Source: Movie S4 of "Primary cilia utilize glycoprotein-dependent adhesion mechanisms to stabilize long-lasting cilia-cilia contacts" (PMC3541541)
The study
The authors ask whether mammalian primary cilia interact physically with their surroundings, looking at mouse retina and liver and at cultured MDCK cells (a canine kidney epithelial line).

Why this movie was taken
Primary cilia are often called non-motile because their axoneme generally lacks the dyneins that drive ciliary beating, so the authors recorded cilium position over time. Live, untreated MDCK cells stably express tubulin-GFP, which labels the cilia. Rapid z stacks were taken on a spinning disk confocal, stated as every 4.5 s, and each was made into a maximum intensity projection. After background subtraction, the preceding image was subtracted from every time point: bright signal is the current image, and a dark shadow indicates where a cilium was at the previous time point. Single greyscale panel showing two cilia, an upper and a lower one. The printed clock, apparently min:s, runs from 00:00 to 11:45. No scale bar; cilia in these cultures are typically 8 to 15 µm long.

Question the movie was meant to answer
Does the position of primary cilia change over time, and if so, how?

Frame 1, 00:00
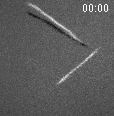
A primary cilium is a single antenna projecting from the apical surface of each MDCK epithelial cell. Its microtubule axoneme grows from a basal body, the mother centriole anchored in the apical cortex, and is sheathed in membrane rich in receptors. In kidney tubules such cilia are thought to sense chemical and probably mechanical cues. They generally lack the dyneins that make motile cilia beat, so displacement here would have to come from elsewhere: fluid movement, thermal bending, shifts of the basal body and cortex, or contact with other structures. The movie asks whether position changes at all, and in what pattern.

Tubulin-GFP marks two long, fairly straight axonemes; the cell bodies cannot be seen. The upper cilium has just swung sideways: its shadow lies well apart from it at one end and converges with it at the end nearer the lower cilium. That fits a rod pivoting about an anchored base, so the converging end is probably basal, though a projection cannot confirm this. The lower cilium has no clear shadow and so has hardly moved; it stays bright presumably because the subtraction is partial. Such different behaviour in neighbours argues against stage drift, but one interval cannot distinguish active from passive movement.

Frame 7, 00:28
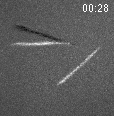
The upper cilium swings through roughly 35° in 28 s, its free end sweeping toward the lower cilium's side, while the end nearer that neighbour shifts much less. This continues to support a basal pivot. The swing is irregular: it first reverses the direction seen at 00:00, moves far by 00:09, backtracks or stalls, then takes another large step just before 00:28, where the shadow diverges widely from the axoneme.

The axoneme also flexes, so the earlier picture of a simple rigid rod was too simple: it bends near mid-length, and at 00:14 its distal and proximal parts shift in opposite directions. There is no regular beat, although sampling every 4.5 s could miss a fast one. Thermal bending alone is probably too weak for such a large swing. A compliant or cortically driven base is plausible; other work on MDCK cilia implicates actomyosin. The lower cilium stays put, which argues against uniform flow unless it is tethered or shielded.

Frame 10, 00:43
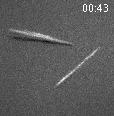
The upper cilium now swings back, its free end moving away from the lower cilium and recovering most of the deflection made just before 00:28. The axoneme turns by about 14° in 15 s while the end nearer its neighbour stays almost in place, which again supports a pivot at the base. The outward swing took one sampling interval, but the return is spread over three: a slight shift by 00:33, then larger steps by 00:38 and 00:43.

A bent spring released in fluid should recoil fastest at first and then slow, so simple elastic recoil fits poorly. A shifting basal anchor, changing cortical tension or local fluid motion could each explain the delayed return; the frames cannot separate them. At 00:38 the free end appears doubled, probably because it moved during the z stack, so some motion is faster than the sampling.

The lower cilium barely moves, so the return is also local to one cilium.

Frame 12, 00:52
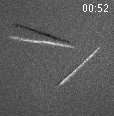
The upper cilium finishes its slow return and then reverses. Its free end moves farther from the lower cilium by 00:47, another 5–6°, then swings back toward it by about 9° in the single interval to 00:52. As near 00:28, the stroke toward the neighbour is abrupt and the return gradual, although two examples do not establish a rhythm.

The presumed basal end also moves this time, by about a third as much as the free end, and the displacement tapers along the shaft. The cilium may therefore still pivot, but about a point beyond its visible near end, with the lowest stretch of axoneme too deep or too dim to see. Alternatively the basal body may be shifting in a compliant apical cortex, perhaps under actomyosin tension. The visible length hardly changes between 00:47 and 00:52, so a large change in tilt is not needed.

The lower cilium now shifts slightly at one end, with a faint shadow there, while its other end holds still. Whole-field drift therefore explains this poorly, but shared local fluid motion remains possible.

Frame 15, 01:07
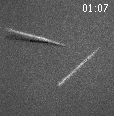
The upper cilium pauses and flexes for about 10 s, then swings back away from its neighbour. Until 01:02 its middle shifts slightly one way and then the other, and the free end looks split, probably because it moved during the z stack. Flexing this small could be thermal. Most of the roughly 7° return then comes in the single interval to 01:07, where the shadow is widest toward the free end. This corrects my earlier pattern of abrupt outward strokes and gradual returns: returns can be abrupt too, so the motion looks like irregular stepping, not a stereotyped beat.

Both ends also lie farther from the neighbour, displaced partly along the cilium's own axis, with only a small change in projected length. That fits a base moving in the cortex better than a fixed hinge, although changing tilt, or signal cancelled where cilium and shadow overlap, could mimic it. The lower cilium shows no net displacement, so the return remains local to the upper one.

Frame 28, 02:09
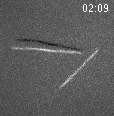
The upper cilium now moves bodily as well as swinging. Its visible near end retreats along its own axis until about 01:26, when the free end has reached the edge of the field; the whole visible axoneme then advances toward its neighbour by 01:50. Both ends finish more than a quarter of a cilium length from where they began. If the visible near end were the basal body, it would have to cross roughly 2–4 µm of apical cortex in under a minute, given typical cilium lengths. More likely the true attachment lies outside the imaged depth, beyond that end, and tilting exposes different stretches of the axoneme. Sideways, the near end still ranges less than half as far as the free end, so the anchor is probably on that side.

The axoneme also flexes: at 01:50 and 01:59 its two halves shift in opposite directions, partly perhaps from motion during the stack. By 02:09 it is fairly straight and has jumped sideways in one interval, more at the far end.

The lower cilium only creeps and turns by about 2°, so drift cannot explain this; local fluid motion could. The gap has narrowed, but no contact is visible.

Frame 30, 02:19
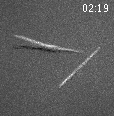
The upper cilium pauses, then reverses the sideways jump it made just before 02:09. Until 02:14 it shifts only slightly and much of its signal cancels against its previous position; in the next interval it turns by roughly 10°, its free end swinging away from the lower cilium. The end nearer the neighbour stays almost in place, so this stroke looks like a pivot again. Whatever carried the whole cilium bodily earlier is not needed here, and pivoting and translation probably alternate or combine.

The axoneme ends up slightly curved, with its free half turned farther in the direction of the swing. A passive rod turned only from its base should have its tip held back by drag, so force probably also acts along the shaft, perhaps from local fluid movement, or the axoneme is relaxing from an earlier bend.

The lower cilium keeps its position and shape over these 10 s, so the stroke is not shared; a uniform flow would need unequal anchoring to explain this. No contact is visible.

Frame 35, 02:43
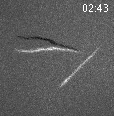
The upper cilium now bends strongly as well as swinging, its two halves moving partly out of step. After a small, uneven flex, its free half turns toward the lower cilium by 02:28 while the other half stays almost in place. By 02:33 the middle has followed and the axoneme is nearly straight. It then swings away by about 8° by 02:38 and back toward the lower cilium by about 13° by 02:43, each time within one sampling interval and with the end nearer the neighbour shifting little.

If that end is basal, the free half leading at 02:28 suggests force along the shaft, perhaps from local fluid motion, rather than drive from the base alone. The axoneme is bowed away from the neighbour at both 02:38 and 02:43, although the swing has reversed. Simple drag on a trailing tip should reverse the bow, so a persistent curvature or uneven loading fits better, though motion during each stack could distort the shape.

The lower cilium makes no matching swing. Two quick reversals remain too few to show a beat.

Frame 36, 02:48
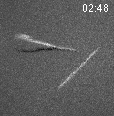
The upper cilium reverses again, its free end swinging away from the lower cilium by roughly 13° in one interval. The end nearer the neighbour shifts far less, so this stroke again resembles a pivot. The direction has now alternated over three successive intervals, but sampling every 4.5 s could alias faster motion into that pattern, so it is not yet evidence of a beat. The free end is broad and smeared, probably because it moved or quivered during the z stack.

The bow has flipped: the axoneme now curves slightly toward the neighbour, flexing nearest the presumed base, with its free part turned farther in the direction of the swing. This weakens the persistent curvature I proposed at 02:43. A base-driven rod should have a lagging tip, so local fluid forces along the shaft are a better guess, although elastic relaxation could contribute.

The lower cilium only creeps slightly at one end, so any such flow is local or the two cilia are unequally anchored.

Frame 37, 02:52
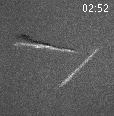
The upper cilium reverses again but travels less far: its free end swings back toward the lower cilium by about 6°, recovering roughly half of the previous stroke. The direction has now alternated over four intervals with unequal amplitude, so the cilium behaves more like a flexible rod jostled around a range of positions than one with a fixed-amplitude beat, though aliasing remains possible. The half nearer the neighbour shifts slightly sideways while the free half moves much more, consistent with a pivot plus a little basal give.

The bow flips with the swing, and the free half again leads the shaft, as it did at 02:48. A second example strengthens the case for force along the shaft, probably from local fluid motion, over drive from the base alone. The mid-shaft looks thickened or doubled, however, probably from motion during the stack, so its curvature is uncertain.

The lower cilium at most creeps slightly along its axis; the swing is not shared.

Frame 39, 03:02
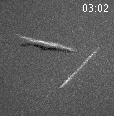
The upper cilium breaks its run of alternating strokes: it nearly pauses, then swings away from the lower cilium. Until 02:57 it makes only small, uneven shifts, and much of its signal cancels against its previous position. Its stepped, doubled shaft suggests that it kept quivering within the z stack, so the pause is in net position, not necessarily in motion. By 03:02 it has turned by about 8–9° in one interval. Displacement grows toward the free end while the end nearer the neighbour hardly moves, again consistent with a pivot there.

The pause makes a steady beat less likely, although sampling every 4.5 s still cannot exclude a faster one. The axoneme finishes nearly straight, without a clear leading or trailing tip, so this stroke adds little support for my shaft-force idea; turning at a compliant base or local fluid motion could both produce it.

The lower cilium makes no matching swing, so the movement remains local.

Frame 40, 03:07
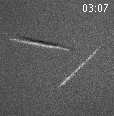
The upper cilium reverses its last stroke and also slides along its own axis. Its free end swings back toward the lower cilium's side by about 6°, while the whole axoneme shifts away from the neighbour by about a tenth of its length in one interval, roughly 1 µm for a typical cilium. Both ends move the same way and the projected length changes little. Cancellation against the previous image could hide part of the near end, but could not carry the free end beyond its old position.

A fixed basal hinge therefore does not explain this stroke, so the pivot I favoured at 03:02 is at best part of the motion. The visible near end may not be the attachment: a basal stretch outside the imaged depth could bend or tilt, or the base could move with the cortex. The axoneme stays nearly straight, giving little evidence of force along the shaft, although local fluid motion remains possible.

The lower cilium shifts only minimally, so whole-field drift is again unlikely.

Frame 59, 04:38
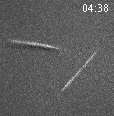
The upper cilium keeps swinging and flexing around a preferred orientation. After a near-pause at 03:21 it swings about 10° toward the lower cilium's side by 03:26, where its free end is forked, probably because it moved during the stack. It kinks farther that way by 03:31, then swings back and straightens by 03:36. A bent axoneme could recoil elastically, but motion during the stack could also produce the stepped shape. Slower swings follow, with wide displacement at the free end by 04:09, another near-pause at 04:24 and a sideways shift by 04:38. The cilium ends within a few degrees of its 03:07 orientation, which favours bounded, irregular fluctuation, probably with elastic restoring force, over a directed turn.

It also dims for about 10 s around 03:50 while its neighbour does not, and by 04:38 it looks about a sixth shorter, although a faint trace continues from its near end. A still stretch should keep over half its signal after this partial subtraction, so the near stretch has really dimmed, probably by tilting toward the edge of the imaged depth.

The lower cilium creeps and turns by 2–3° over 90 s. It moves slowly, perhaps with its cortex or because it is more constrained.

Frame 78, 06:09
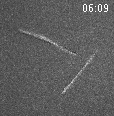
The upper cilium briefly leaves the imaged depth and returns, then shows a longer, flatter pose. It first turns sharply: in the one interval to 04:43 its free end sweeps about 14° away from the lower cilium, smeared by motion during the stack. Its near stretch then fades. At 05:07 only its shadow remains while the neighbour stays bright, but it is back by 05:12 at almost the same angle, and it dims again at 05:21. Loss from one cilium alone argues against failed exposure. A brief tilt or lift out of the stack fits, but so does a small focus shift that affects only a cilium lying near the edge of the imaged depth.

The axoneme shifts sideways by 05:40 and turns further by 05:55. It now looks roughly 45–50% longer than at 05:12, far too fast for growth, so flatter tilt is likelier. Out-of-plane motion could therefore also explain some earlier apparent slides along the axis.

The near end has closed about half of the gap it had at 04:38, without visible contact. This end advances and retreats along the shaft yet moves less sideways than the free end, so it is probably not the base itself but the visible limit of a stretch leading to it. The lower cilium turns by only about 2°.

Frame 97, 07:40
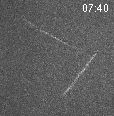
The upper cilium keeps reorienting through roughly 20° without settling into a beat. By 06:24 it has swung broadly toward the lower cilium's side, and its near end stays closest to that neighbour until about 06:33, still without visible contact. The strokes caught at 06:38 and 06:52 go in opposite directions. At 06:52 the free end sweeps about 12° in one interval and in the next, to 06:57, it swings back by as much. Both times the displacement closes toward the near end, which supports a pivot on that side. By 07:12 the middle moves more than either end, so the axoneme flexes as well.

The axoneme then turns away by 07:26 and partly back by 07:40. It dims at 07:21, recovers, and is dim and slightly kinked again at 07:40, when its near end has retreated. The almost immobile neighbour stays bright, so cancellation alone explains this dimming poorly. Tilt out of the imaged depth fits better. The lower cilium only creeps, so unequal anchoring or local forcing, perhaps cortical or fluid, remains likely.

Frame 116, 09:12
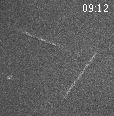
The upper cilium repeatedly leaves the imaged depth for seconds at a time and returns, while drifting toward the lower cilium's side. It almost vanishes at 08:00, is visible again at 08:04, fades at 08:14, and leaves little but shadow at 08:28 and a faint trace at 08:33, while the neighbour stays bright. Its axoneme turns by about 6° until 08:09, its free end leading. It is back by 08:38, and by 08:43 lies close to its 07:40 angle. Such brief, selective losses suggest that it hovers at the edge of the imaged depth, where a small tilt or focus shift hides it, although fast blurring during the stack could contribute.

The axoneme is broad at 08:57, probably because it moved during the stack, with its shadow on the neighbour's side: this stroke runs against the net drift. By 09:12 the free end lies about a fifth of a cilium length from its 07:40 position. The near stretch is faint at both times, so the visible length does not measure true length; it reaches farther toward the neighbour at 09:02 than ten seconds later.

The lower cilium turns by 2–3°. Its tighter attachment, or weaker local forcing, remains a guess.

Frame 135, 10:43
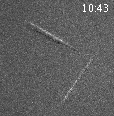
The upper cilium swings both ways through roughly 20°, with no steady turn. Its visible length flickers first: long at 09:16, about a third shorter at 09:21 and long again at 09:26, far too quick for microtubule growth or disassembly, so its near stretch probably tilts in and out of the imaged depth. It moves irregularly toward the neighbour's side until about 09:45, and its near end is curved at 09:55. In the single interval to 10:00 it then swings about 11° away, with the free end moving most.

The strokes to 10:14, 10:28–10:33 and 10:43 also point away from the neighbour's side, but returns separate them: about 5° at 10:19 and 9° at 10:38. These forward and return strokes nearly cancel, so the cilium fluctuates back and forth around a mean orientation. The force could be cortical or fluid.

The near end again closes much of the gap by 09:26 without visible contact, and has retreated by 10:43. The lower cilium creeps slightly along its axis, turning only about 1°, so the swings remain local.

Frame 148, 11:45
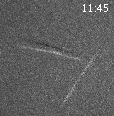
The upper cilium keeps fluctuating to the end, swinging both ways without a steady beat. It is still turning away from the lower cilium's side at 10:52, has reversed by 11:02 with its free end moving most, and flexes as it swings on by 11:11. A stroke caught at 11:26 returns about 10° in one interval. At 11:35 the axoneme is dim and kinked with little shadow, so it may be tilted or blurred by motion rather than still.

By 11:45 it has swung back, ending roughly 17° from its 10:43 orientation. The last stroke is nearly parallel to its shadow, so the whole visible shaft shifts and a fixed hinge cannot explain it alone. A moving or tilting base, or local fluid force, remains possible.

The near end approaches the lower cilium without visible contact; that neighbour only creeps and flexes slightly. Position therefore changes irregularly and differs between cilia, but the movie cannot identify the driver.

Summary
Each MDCK cell normally carries one primary cilium, a membrane-covered microtubule axoneme growing from a basal body in the apical cortex. Tubulin-GFP shows two such axonemes behaving very differently. The upper cilium swings, flexes and shifts bodily throughout. It turns through roughly 35° in the first 28 s, shifts along its own axis between 01:07 and 02:09, and reverses direction over successive intervals from 02:33 to 02:52 with unequal strokes. Pauses, as at 02:57 and 03:21, interrupt the motion, and abrupt swings of 10° or more recur, as at 04:43, 06:52 and 10:00. At 05:07, 08:00 and 08:28 its signal almost disappears for one or two images while its neighbour remains visible, so it probably slips briefly out of the imaged depth. It is still shifting sideways at 11:45.

The lower cilium makes no comparable swings, but turns by roughly 15° overall, at a nearly steady 1.3° per minute, and slides slightly along its axis. Cortical movement, local fluid motion, thermal bending and elastic recoil could all contribute; the movie does not separate them.

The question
Yes, position changes over time, and the movie shows this clearly for both cilia. The upper one moves within single intervals of just under 5 s: its shadow diverges from it at 00:00, 01:07 and 02:52, and lies nearly parallel at 11:45. Its sideways motion is consistently larger at the free end than at the end nearer the neighbour, so pivoting on that side dominates, with flexing and some translation added. A step one way tends to be followed by a step back, superimposed on a slower wander. The lower one changes slowly, as comparing 00:00, 06:09 and 11:45 shows.

How they move is answered only partly. Stroke size and timing are irregular, with no stereotyped beat visible, but sampling could miss fast motion. Projection hides tilt, the bases are not marked, and two cilia cannot establish how common this is. The driver remains unidentified here; work on optically trapped MDCK cilia needed actomyosin-driven basal-body motion as well as axoneme mechanics to model tip fluctuations (PMC7105448).

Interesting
1. The lower cilium's slow turn moves its end nearest the upper cilium by about a seventh of a cilium length, mostly along its own axis, while the other end moves more than a third. That near end may be its base, on a slowly rearranging cortex. I am confident of the turn, not of the cause. Labelling centrioles and perturbing actomyosin would test this.

2. The upper cilium's free half sometimes leads the shaft, as at 02:48 and 02:52. Force may act along the axoneme, from fluid or within the cilium, rather than only at its base. Confidence is low because it moves during each stack. Fast single-plane imaging with tracer beads could separate these sources.

3. The upper cilium's visible length rises by roughly 45–50% between 05:12 and 05:55 and changes by about a third between neighbouring images at 09:16–09:26, mainly as its near stretch appears and fades, probably through tilt. I am fairly sure growth is too slow to explain it. Fast volumetric imaging with membrane and basal-body markers would measure true length and tilt, and show whether the upper base lies beyond its visible near end.

